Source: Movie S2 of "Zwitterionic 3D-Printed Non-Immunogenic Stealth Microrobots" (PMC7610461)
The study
The authors 3D-print microscopic hydrogel helices ("microrobots", designed 20 µm long and 5 µm in diameter) by two-photon polymerization, from new zwitterionic (ZW) photoresists or from PEG as control, and test how cells and proteins interact with them.

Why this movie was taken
It is part of the tests with immune cells in culture. Free-floating, non-actuated microrobots are cultured with J774A.1 mouse macrophages, THP-1 human monocytes (a non-adherent line) or mouse splenocytes (mixed spleen immune cells). The movie opens with a title card and a cartoon, which are not data. Recordings are greyscale; no fluorescent marker is described for them. Labels name the cell type and robot material; "stealth" is the authors' label for ZW robots. The closing section has two panels: monocytes with a 7x7 array (left) and splenocytes with an 8x7 array (right), scale bars 50 µm, clock in h:min. Macrophages were given 1 h to attach, then imaged every 5 min; imaging of the other cells began right after seeding.

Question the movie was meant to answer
How do different immune cells behave around microrobots of each material, and what happens to the robots?

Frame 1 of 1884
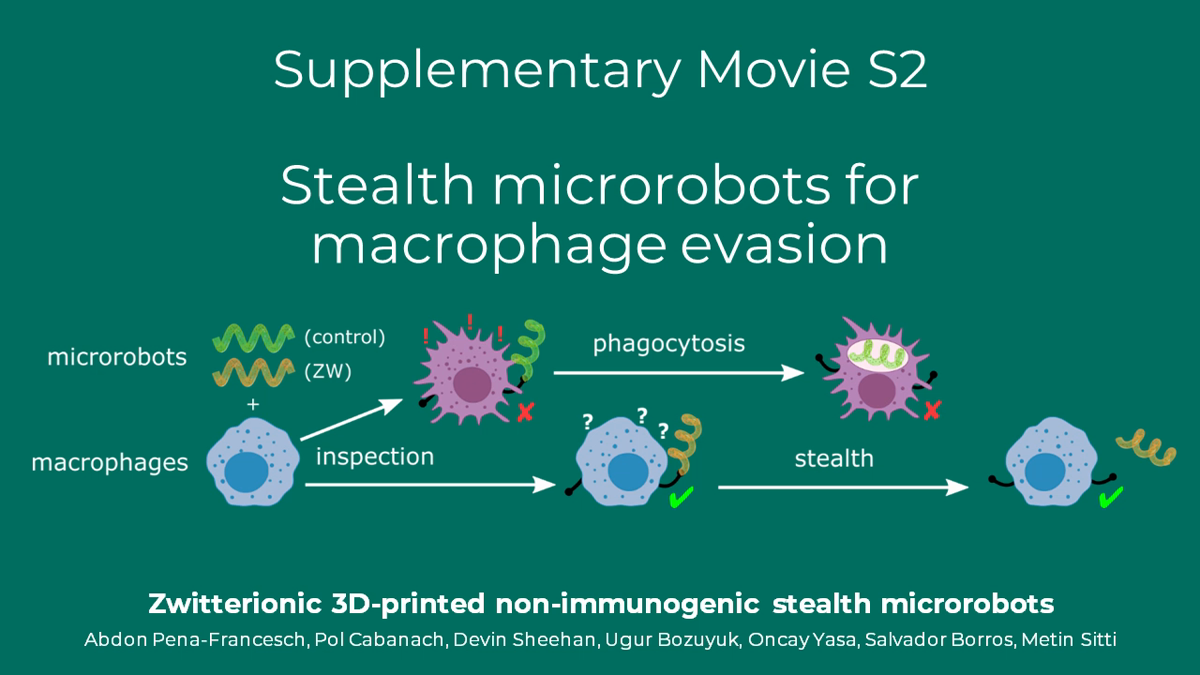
The system pairs professional phagocytes with a synthetic target about as long as, or longer than, the cells themselves. Macrophages such as J774A.1 adhere, crawl and probe their surroundings with actin-driven ruffles and filopodia. In other work, a foreign surface in serum-containing medium quickly adsorbs proteins, including complement fragments and antibodies where present; these opsonins engage complement and Fc receptors, while scavenger receptors can bind some surfaces directly. Receptor clustering then drives actin to push a membrane cup around the target and seal it in a phagosome. A 20 µm helix is demanding, because the cell must find enough membrane, and a shallow approach angle can stall the cup into spreading. Zwitterionic groups hold water tightly through paired charges, so they should resist protein adsorption and leave receptors little to grip; PEG also hydrates, which makes it a strict control. THP-1 monocytes, non-adherent and less phagocytic, and mixed splenocytes, largely lymphocytes, test whether responses depend on cell type.

No living cell has been shown yet: this title cartoon only states the authors' hypothesis, that macrophages inspect both robots but engulf the control and release the ZW one. The recordings must show whether contact leads to wrapping, carrying, or departure.

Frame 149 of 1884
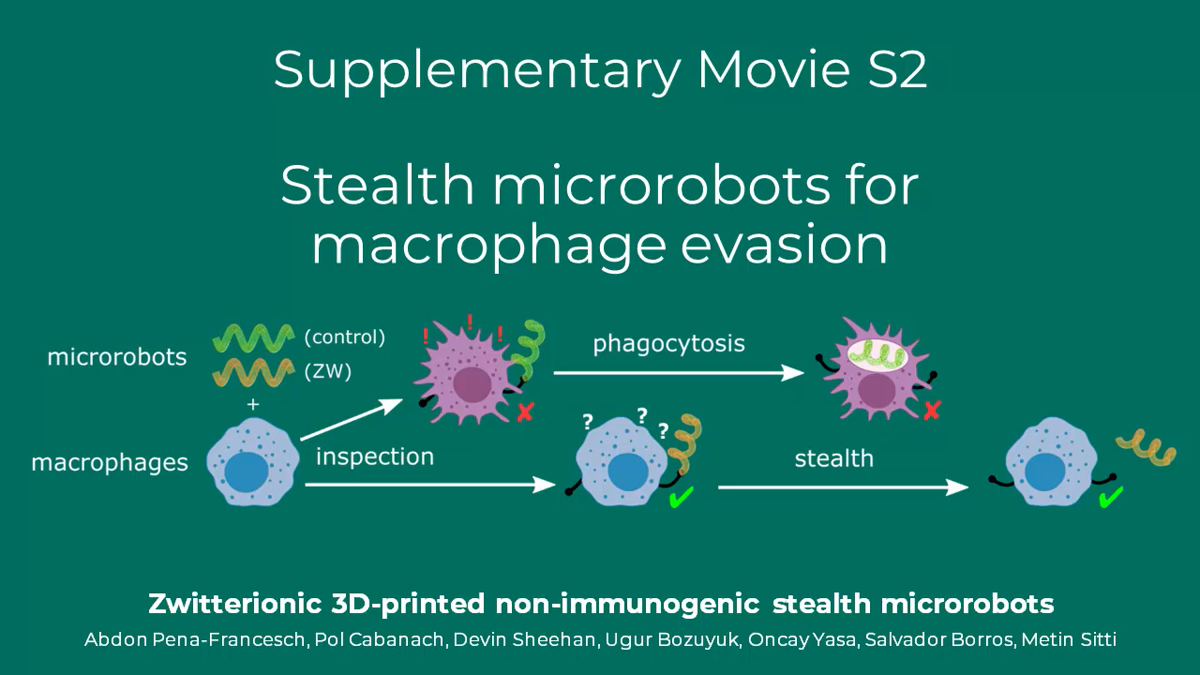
No cell has yet been recorded: the same title cartoon stays up throughout this interval, so macrophage behaviour toward either material remains untested and elapsed movie time here is not biological time.

The scheme does sharpen what to look for. It draws both robots being touched first, so its claim is that macrophages discriminate after contact, not that they fail to find the ZW helix. If so, cells should probe both materials, and the difference should lie in whether adhesion strengthens into wrapping. A robot that is simply never met would look equally untouched, so only visible contact followed by separation would support evasion. Robots lying under or over a cell could also pass for engulfed in greyscale images; a helix that travels with the cell and stays within its outline would be better evidence of uptake, though firm surface attachment could also carry it.

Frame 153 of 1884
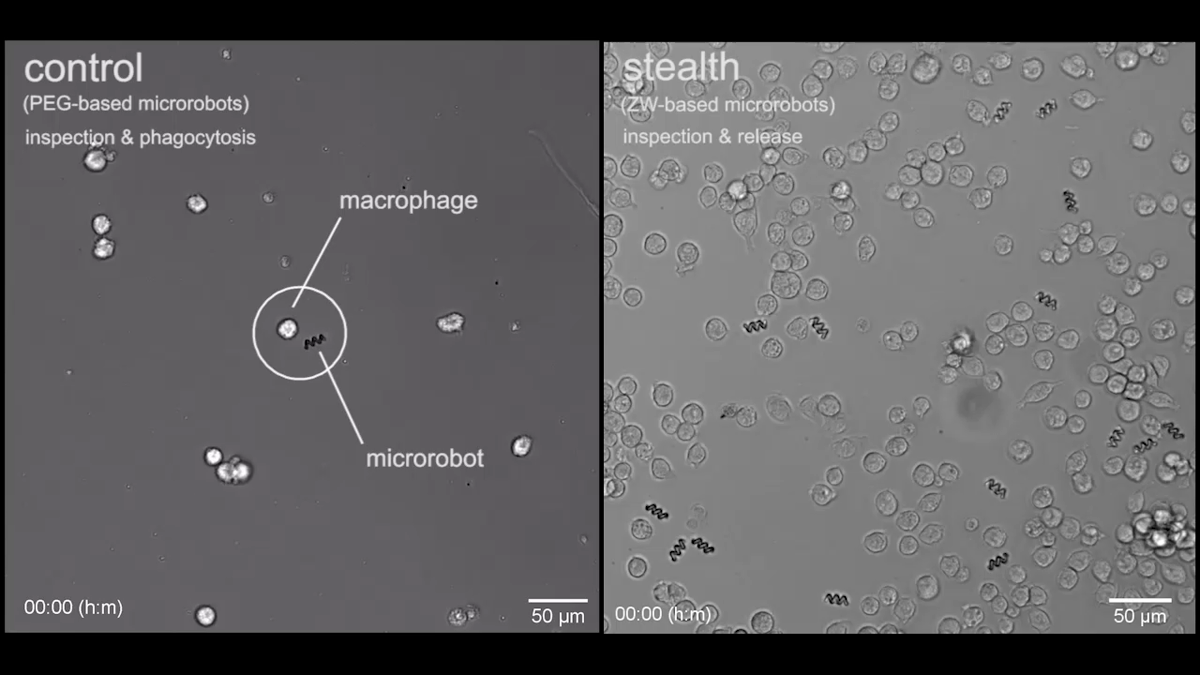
Living macrophages now appear at clock time 00:00, after their hour of attachment, and most are still compact and round, so adhesion has probably begun but spreading is limited. In the ZW culture a few cells are already elongated or trail a thin process, as expected of macrophages starting to polarize and crawl. The helices are about one cell diameter long, so swallowing one would require a large membrane supply.

In the PEG culture the marked macrophage sits just beside a single robot that is still outside its outline. In the ZW culture several helices lie close to or against cells, but a still image cannot separate active probing from chance settling. No wrapping or release has occurred yet; the panel labels announce the authors' conclusions.

The comparison is not evenly matched: the PEG field has about a dozen cells and one robot, while the ZW field is crowded with cells and has many robots. Crowding should raise encounters in the ZW field, so low uptake there would be hard to blame on missed contact.

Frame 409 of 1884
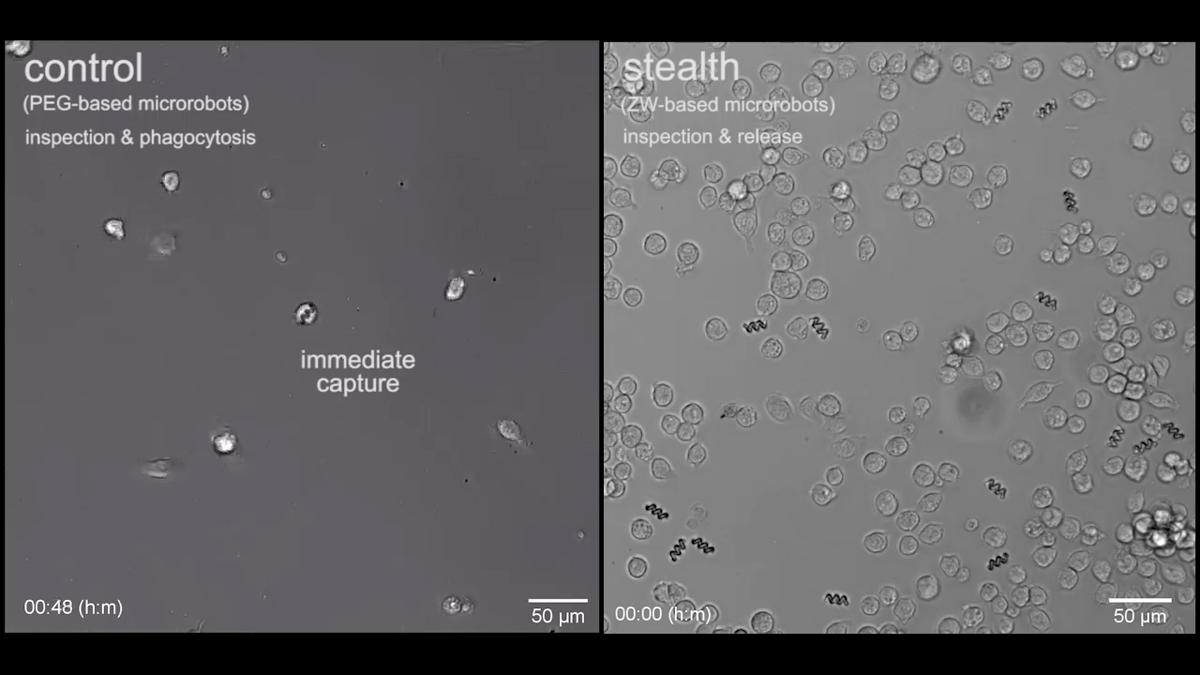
The PEG-side macrophage captures its robot end first and within minutes. Through 00:22 a gap of several micrometres remains, and the free helix turns and shifts without visible contact, probably by drift. At 00:24 the cell pushes a fringe of fine processes toward it; at 00:26 the helix is attached by one end and swung to point away from the cell; at 00:28 it is partly drawn in, and by 00:30 it lies almost wholly across the cell. At 00:48 it still spans a compact outline. This order fits receptor engagement followed by actin-driven pulling and wrapping, probably on adsorbed protein despite PEG's hydration. Starting at a tip should help, because the cup then has only a 5 µm cross-section to surround. A sealed phagosome is not shown, since a robot held on top of the cell would look similar.

Robot-free neighbours were already flattening: one at 00:06, another by 00:18, and several at 00:26. Protrusive activity was therefore rising across the culture before capture and was not caused by it; the delay may reflect the captor's readiness as well as distance. The ZW culture is held at 00:00, so its unchanged cells say nothing yet about evasion.

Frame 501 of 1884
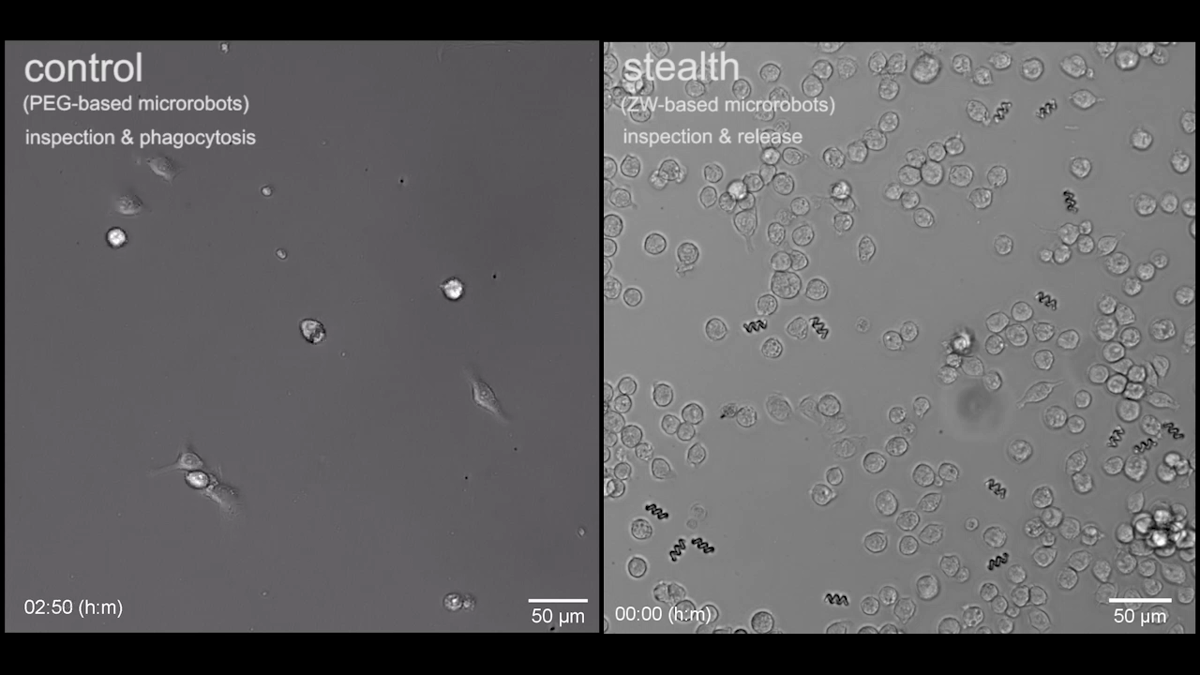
The PEG-side macrophage keeps its robot for a further two hours and carries it as it moves, which strengthens the case for uptake. At 01:24 it flattens, and the helix shows its full 20 µm length along one margin with only a thin rim of cell beyond it, so the robot has been neither bent nor shortened. The cell stays spread until about 02:08, then becomes compact again, having shifted by about its own diameter. The helix's dark segments stay within its outline, although they lie toward one side. The cell has therefore recovered shape changes and some crawling despite the bulky cargo, probably by reorganizing its actin cortex around it. Internalization remains likely rather than proven, because a helix firmly bound to the upper surface could also be carried this way.

Robot-free neighbours also alternate between flat and round, and some are round again after 00:48, so the captor's own rounding need not be caused by its cargo. Elsewhere, macrophages gather into a touching group with no robot visible. The ZW culture remains held at 00:00.

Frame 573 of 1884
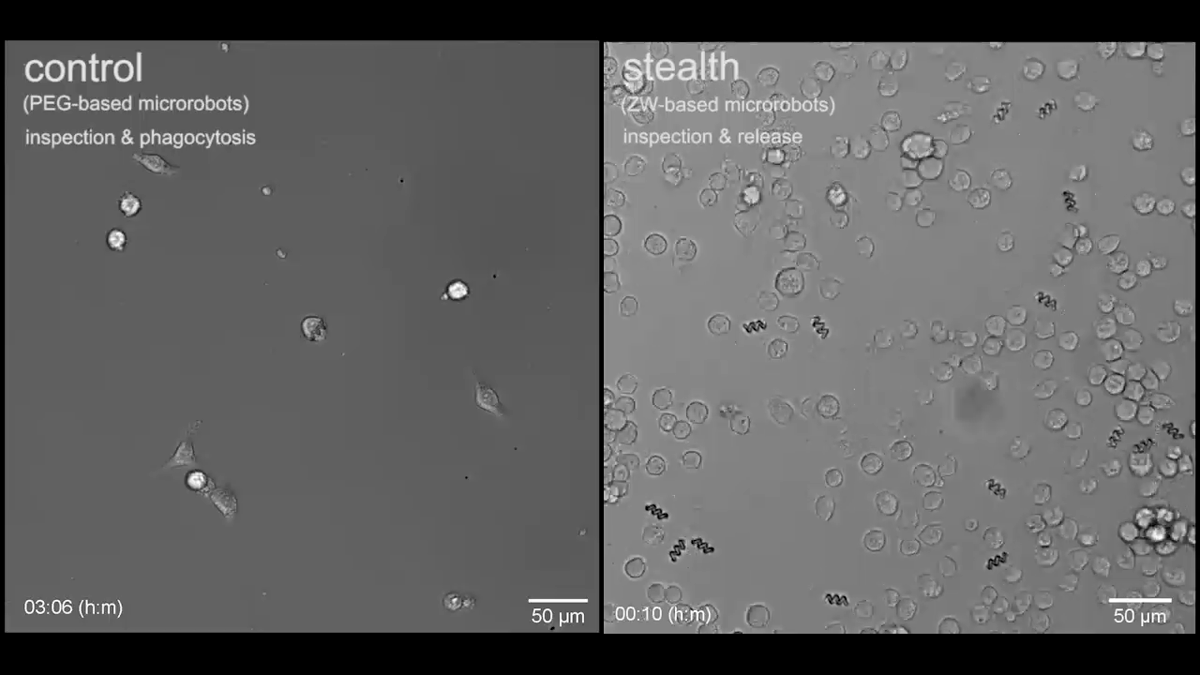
The ZW-side macrophages begin to move, but in their first 10 minutes none clearly takes up a helix. All 15 marked robots keep nearly the same place and orientation, while nearby cells shift slightly and some elongated ones shorten. The robots have probably settled on the dish, so macrophages must extend or crawl to them. One helix already borders or overlaps a cell without obvious wrapping or removal. That fits weak receptor engagement, but cells that are not yet ready to engulf would look the same, and loss of fine detail could hide thin probing processes. The PEG robot was not grasped until 00:26, so it is too early to compare. A bright clump also appears over a cell group away from the robots, probably loosely attached cells resettling.

The PEG captor still holds its robot at 03:06, where that recording stops. A robot-free neighbour has rounded up since 02:50, again separating rounding from cargo.

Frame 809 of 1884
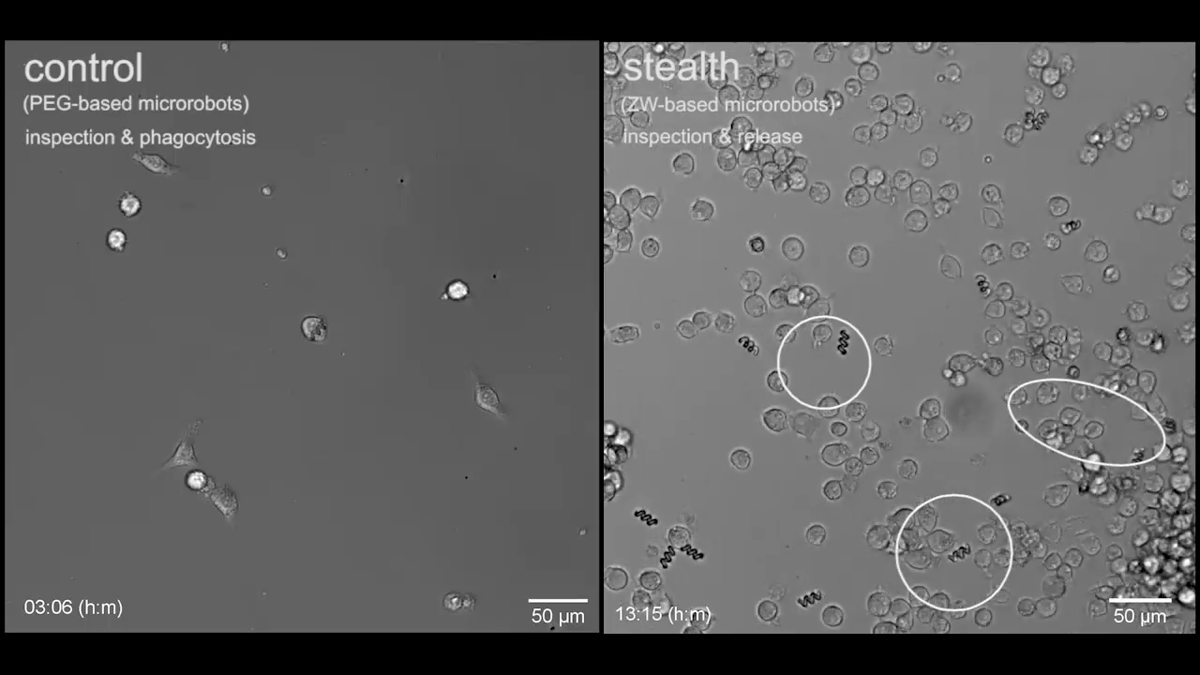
Over about 13 hours, ZW-side macrophages repeatedly reach helices and shift them without keeping them. The lower circled robot is tilted beside a cell from 02:10 to 04:50, flat at 06:10, on end at 07:30, then flat again and moved among other cells through 13:15. The upper one is turned and shifted as cells touch it, stands on end from about 05:30 to 08:50, and lies flat at 09:30 when cells return. For much of that time no cell is near, so an upright helix needs no cell to hold it and is not by itself a sign of capture. Cells therefore grip or push the robots, but attachment probably fails to mature into a phagocytic cup, as weak opsonin and receptor binding would predict. The PEG helix was captured within half an hour, so slow readiness is now a poor explanation, though that control is one event.

All 15 marked robots can still be found, coils exposed or end-on, at 05:55 and 10:10. At 13:15 one is half hidden among cells beside a clump and stays undecided. That clump at the field's edge persists and expands, suggesting lasting cell aggregation rather than the resettling I proposed.

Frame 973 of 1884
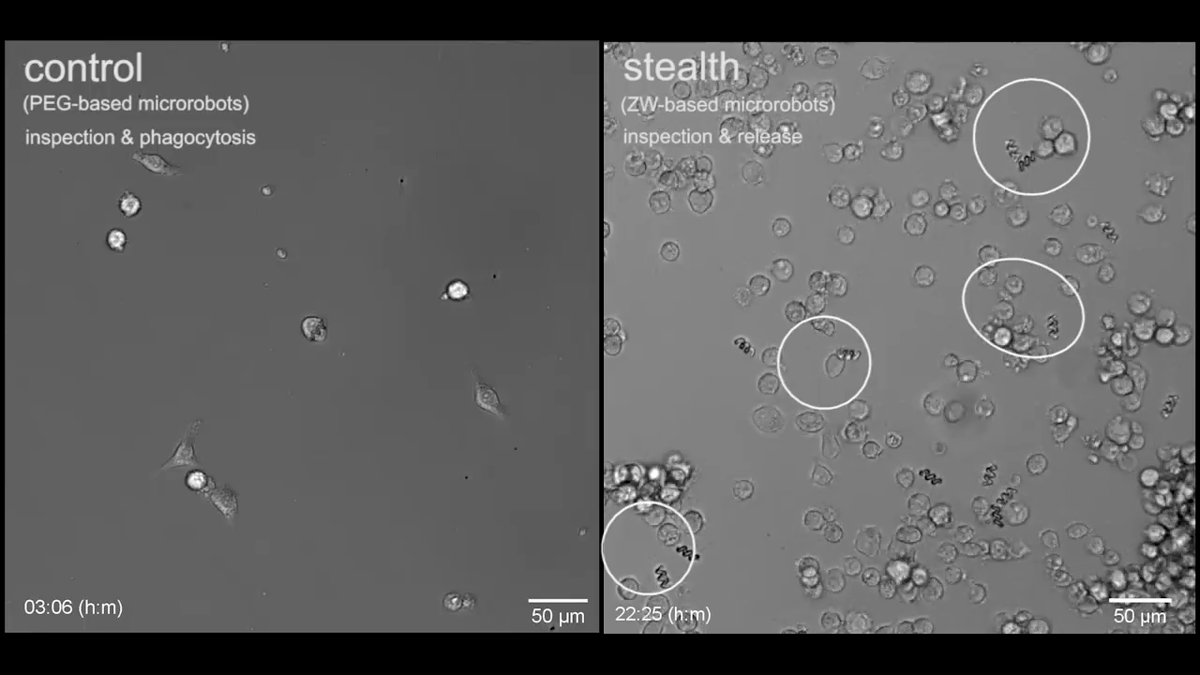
ZW-side macrophages keep meeting and moving helices up to 22:25, and every robot that disappears among them and can be followed comes out again. The clearest case is the helix half hidden at the clump's margin: it shows at the edge of the cell mass at 14:10, lies fully exposed by 14:35, and ends beside an upright helix that later lies flat. In the lower circle a robot is hard to resolve among cells at 14:50 and again at 15:45, but shows its coils at 15:05 and from 16:10, then leaves the group by 17:30. The robot in the long ellipse is turned beside cells and shifts out of their group by 19:15. Overlap in these images is therefore not uptake, and neither grip nor pushing matures into stable capture. If proteins were steadily coating the ZW surface, capture should become likelier with time; its absence suggests, without proving, that fouling stays low.

One robot moves out of the field, still exposed, around 19:55. The central robot gains a cell against one end from about 22:10.

Cells also pile up in bright clumps at both edges, leaving more open space between. This could reflect mutual adhesion, proliferation or declining culture health. The PEG recording remains held at 03:06, offering no control at this age.

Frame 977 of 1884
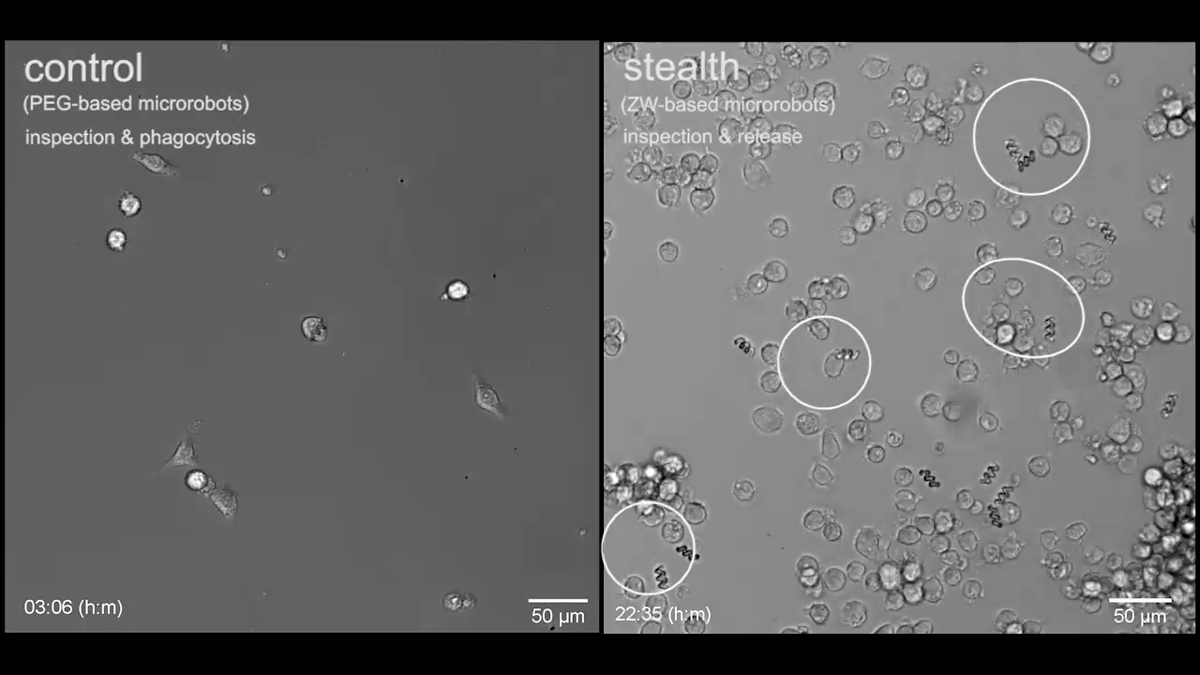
The macrophage touching the central ZW helix keeps its contact through these 10 minutes but does not advance around it. It is drawn out toward the robot yet still meets only one end, and the rest of the helix stays exposed with its position and angle nearly unchanged, so the cell is neither wrapping nor noticeably pulling it. On the PEG side a macrophage also took hold of one end, but went from that attachment at 00:26 to overlapping nearly the whole helix by 00:30, so this contact looks stalled, although ten minutes is too short to show that it will end in release.

Neighbouring cells still shift and change outline, and a ragged cell nearby becomes more rounded, so the culture is not simply immobile. That weakens, without excluding, poor late health as the reason for non-uptake. One small, irregular cell near the central group fades to a faint granular trace, which could be death or loss of focus. The other marked robots remain uncaptured.

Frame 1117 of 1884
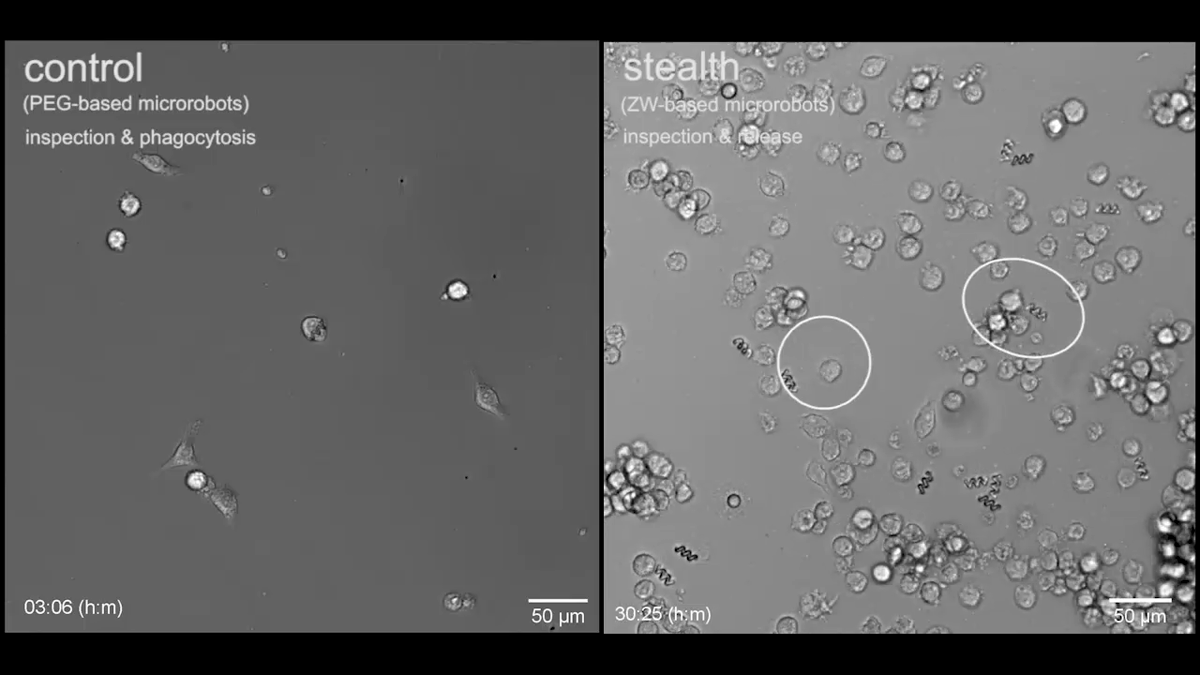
The stalled contact at the central ZW helix ends in release. At 22:50 the helix has swung round the cell's far side while still touching it with one end, by 23:05 the two are apart, and by 23:55 the robot lies about 28 µm away, then about 40 µm at 24:10. The old contact cell stays in place, rounded. Swinging about one end suggests a small adhesion or push rather than a cup; a neighbour touched at about 23:05 may have relayed the robot onward. It then rests exposed beside other cells through 30:25. In the ellipse, cells turn a helix repeatedly at the margin of their cluster, yet its coils stay visible outside them.

Robot movement slows with time, and the trio below, rearranged by about 25:05, only swivels one member near 28:25. At 30:25, 13 of the 15 marked robots are still identifiable with coils exposed; one had already left the field and one at the lower border is no longer resolved.

More cells now look ragged or granular. One beside the trio darkens, sheds granules from 26:25 and shrinks to a pale remnant by 29:30, probably dying. Declining health may therefore contribute to late non-uptake, so the earlier releases are the stronger evidence for evasion.

